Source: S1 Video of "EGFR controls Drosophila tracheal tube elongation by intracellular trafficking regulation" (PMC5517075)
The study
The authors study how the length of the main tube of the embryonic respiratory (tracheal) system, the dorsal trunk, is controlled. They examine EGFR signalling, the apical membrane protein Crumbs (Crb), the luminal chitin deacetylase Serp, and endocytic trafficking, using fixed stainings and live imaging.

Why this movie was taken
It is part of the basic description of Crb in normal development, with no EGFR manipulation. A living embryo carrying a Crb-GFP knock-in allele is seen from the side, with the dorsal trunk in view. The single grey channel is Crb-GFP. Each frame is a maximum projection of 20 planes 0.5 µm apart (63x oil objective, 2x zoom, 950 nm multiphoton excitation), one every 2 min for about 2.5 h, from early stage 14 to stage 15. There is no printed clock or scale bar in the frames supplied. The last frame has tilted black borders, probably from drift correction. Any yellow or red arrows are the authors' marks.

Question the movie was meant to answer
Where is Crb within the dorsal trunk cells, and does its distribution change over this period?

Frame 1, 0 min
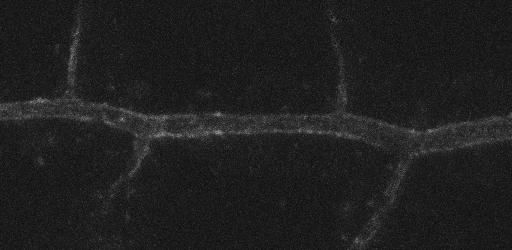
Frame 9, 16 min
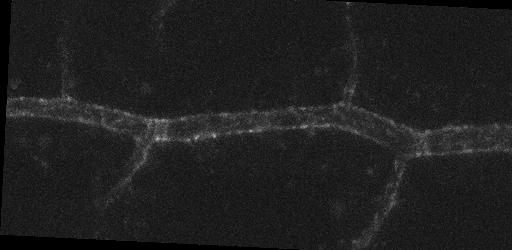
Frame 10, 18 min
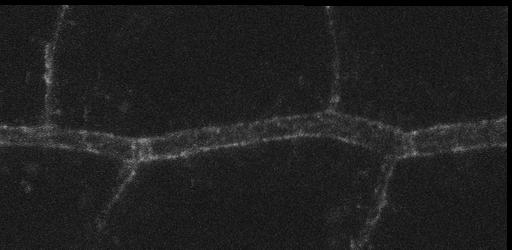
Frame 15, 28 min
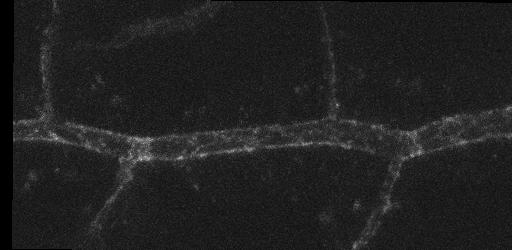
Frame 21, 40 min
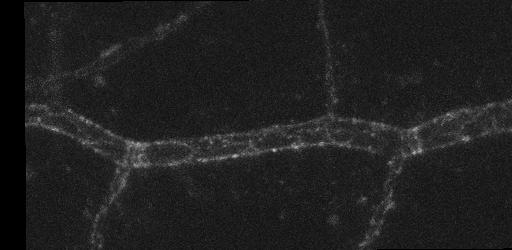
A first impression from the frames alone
Crb-GFP shifts from a diffuse luminal-face signal to a mesh of cell borders during stages 14 to 15. Seen: at 0 min the luminal face is grainy with no cell mesh. Cross-lines appear in the central stretch at about 44 min, and closed outlines with dark centres are clear beyond the right root at 116 to 144 min. Known: Crb can occupy the free apical membrane or the subapical region. Inference: cells change which apical pool dominates, through trafficking, retention or turnover. The same borders persist for many minutes and the change builds gradually, so it is unlikely to be one focal shift. Apical expansion diluting the diffuse pool could mimic part of it.

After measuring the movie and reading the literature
Crumbs pattern shifts from cell faces to borders
In one fly embryo filmed for about two and a half hours, the Crumbs protein in the main airway tube changes from a grainy coat over the inner surface to a net marking cell borders, which is what the authors themselves say this movie shows.

The change is real in this one embryo. Early on, the trunk wall is grainy; later the same stretch shows cell outlines with dark centres. I measured only structure that recurs between frames, so camera noise drops out. In the right segment its contrast rises from 0.18 to 0.60, against 0.06 for a featureless face. Divided into nine windows over two trunk segments, the border-to-face ratio is higher in frames 42-58 than in frames 1-9 in nine of nine, and the face is dimmer in nine of nine.

The weaker results matter. By frames 28-38 the ratio is up in eight of nine windows and the border excess in seven of nine. On the right, the excess grows within the unbroken frames 11-26, then plateaus, is higher after the resets at 39 and 42, and does not rise again. The movie contains four field resets and one display change. Some joins shift the index the wrong way and some help it, but the main drift also happens inside unbroken stretches.

Could growth or resolution mimic it? The late pattern squeezed into the early tube, with noise, stays detectable. A uniform pool added to the late right-segment pattern leaves an excess of 11-13, while the early value is 5.4. Growth does contribute: the face dims to about half, close to what area growth predicts. So the movie shows a changing balance between face and borders. It does not show that molecules move from one to the other.

The source paper says this directly. The S1 Video legend describes Crumbs first in the apical free region and then in the subapical region, and the text cites the movie for 'progressive enrichment'. Fig 4 shows E-Cadherin marking borders before Crumbs, Uif remaining over the face, and blocked Rab5 keeping Crumbs on the face. Stage 14 controls in S4 and S5 and stage 16 controls in S3 and S4 agree. Fig 5C adds that loss of Rab11 activity lowers the ratio. These carry the trafficking explanation, which this movie alone cannot test.

The other three movies last minutes and cannot test repetition. The nearest later paper restates the mesh from stage 15 and moves on to border orientation. What remains new is a rough time course from one embryo and a caution about dilution, so the score is low.

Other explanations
1. Growth dilutes the face pool and unmasks a constant border pool: about 15% as the main cause, likely as a contributor. For: dark level falls to about 0.52 by frames 50-58 while width x1.5 and axial spacing x1.13 (eye-read anchors) predict about 0.59; excess plateaus after frame 26. Against: adding a uniform pool to the late right-segment pattern leaves an excess of 10.9-13.4, against 5.4 observed early; excess rises within 11-26. Not tested on the central segment.
2. Early cells too small to resolve: 3%. The late pattern shrunk to early width with noise keeps CV 0.46-0.48 against 0.18 observed; E-Cadherin is resolved at that stage in Fig 4. Only geometry and noise were simulated.
3. Focus, field or display change: 5% as main cause. For: five breaks, and part of the 38-42 and 59 gain coincides with resets. Against: changes also run within uninterrupted stretches.
4. Bleaching: cannot create a mesh; total projected signal per length is 1.35x at 56-58 and 1.10x at the end.
5. Any apical membrane marker would show the mesh: unlikely, Uif does not (Fig 4F-I).

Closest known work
PMC5517075 (opened, source): nearest; same movie, same claim, same proposed mechanism. Left over is only a rough per-frame measurement.
PMC6283610 (opened; same Crb-GFP allele and method): restates strong SAR mesh from stage 15; adds that Crb is higher at longitudinal borders, with time-lapse from end of stage 15 and FRAP. Differs in stage and question.
PMC5711895 (passage and abstract read; pupal wing): Crb distribution is dynamic and becomes stabilised in the subapical region before hair formation; different tissue.
PMC4728308 (abstract only): Rac1 promotes Rab5-dependent Crb endocytosis in trachea.

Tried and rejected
Threshold edges failed at branches and dark cell centres; robust fits used. Single-frame p10/p90 is partly noise-driven (flat face gives 0.71), so cross-frame measures are the main evidence. My first draft said borders gain Crb in general; the window test made me narrow that to the right segment. Individual cells were not counted because outlines are incomplete in projection. The first simulation used noise sd 8.5 against about 7.2 measured; the second added 5.5 to already noisy data. S2-S4 videos unusable as repeats. Central segment after frame 58 not measured: it tilts and leaves the field.

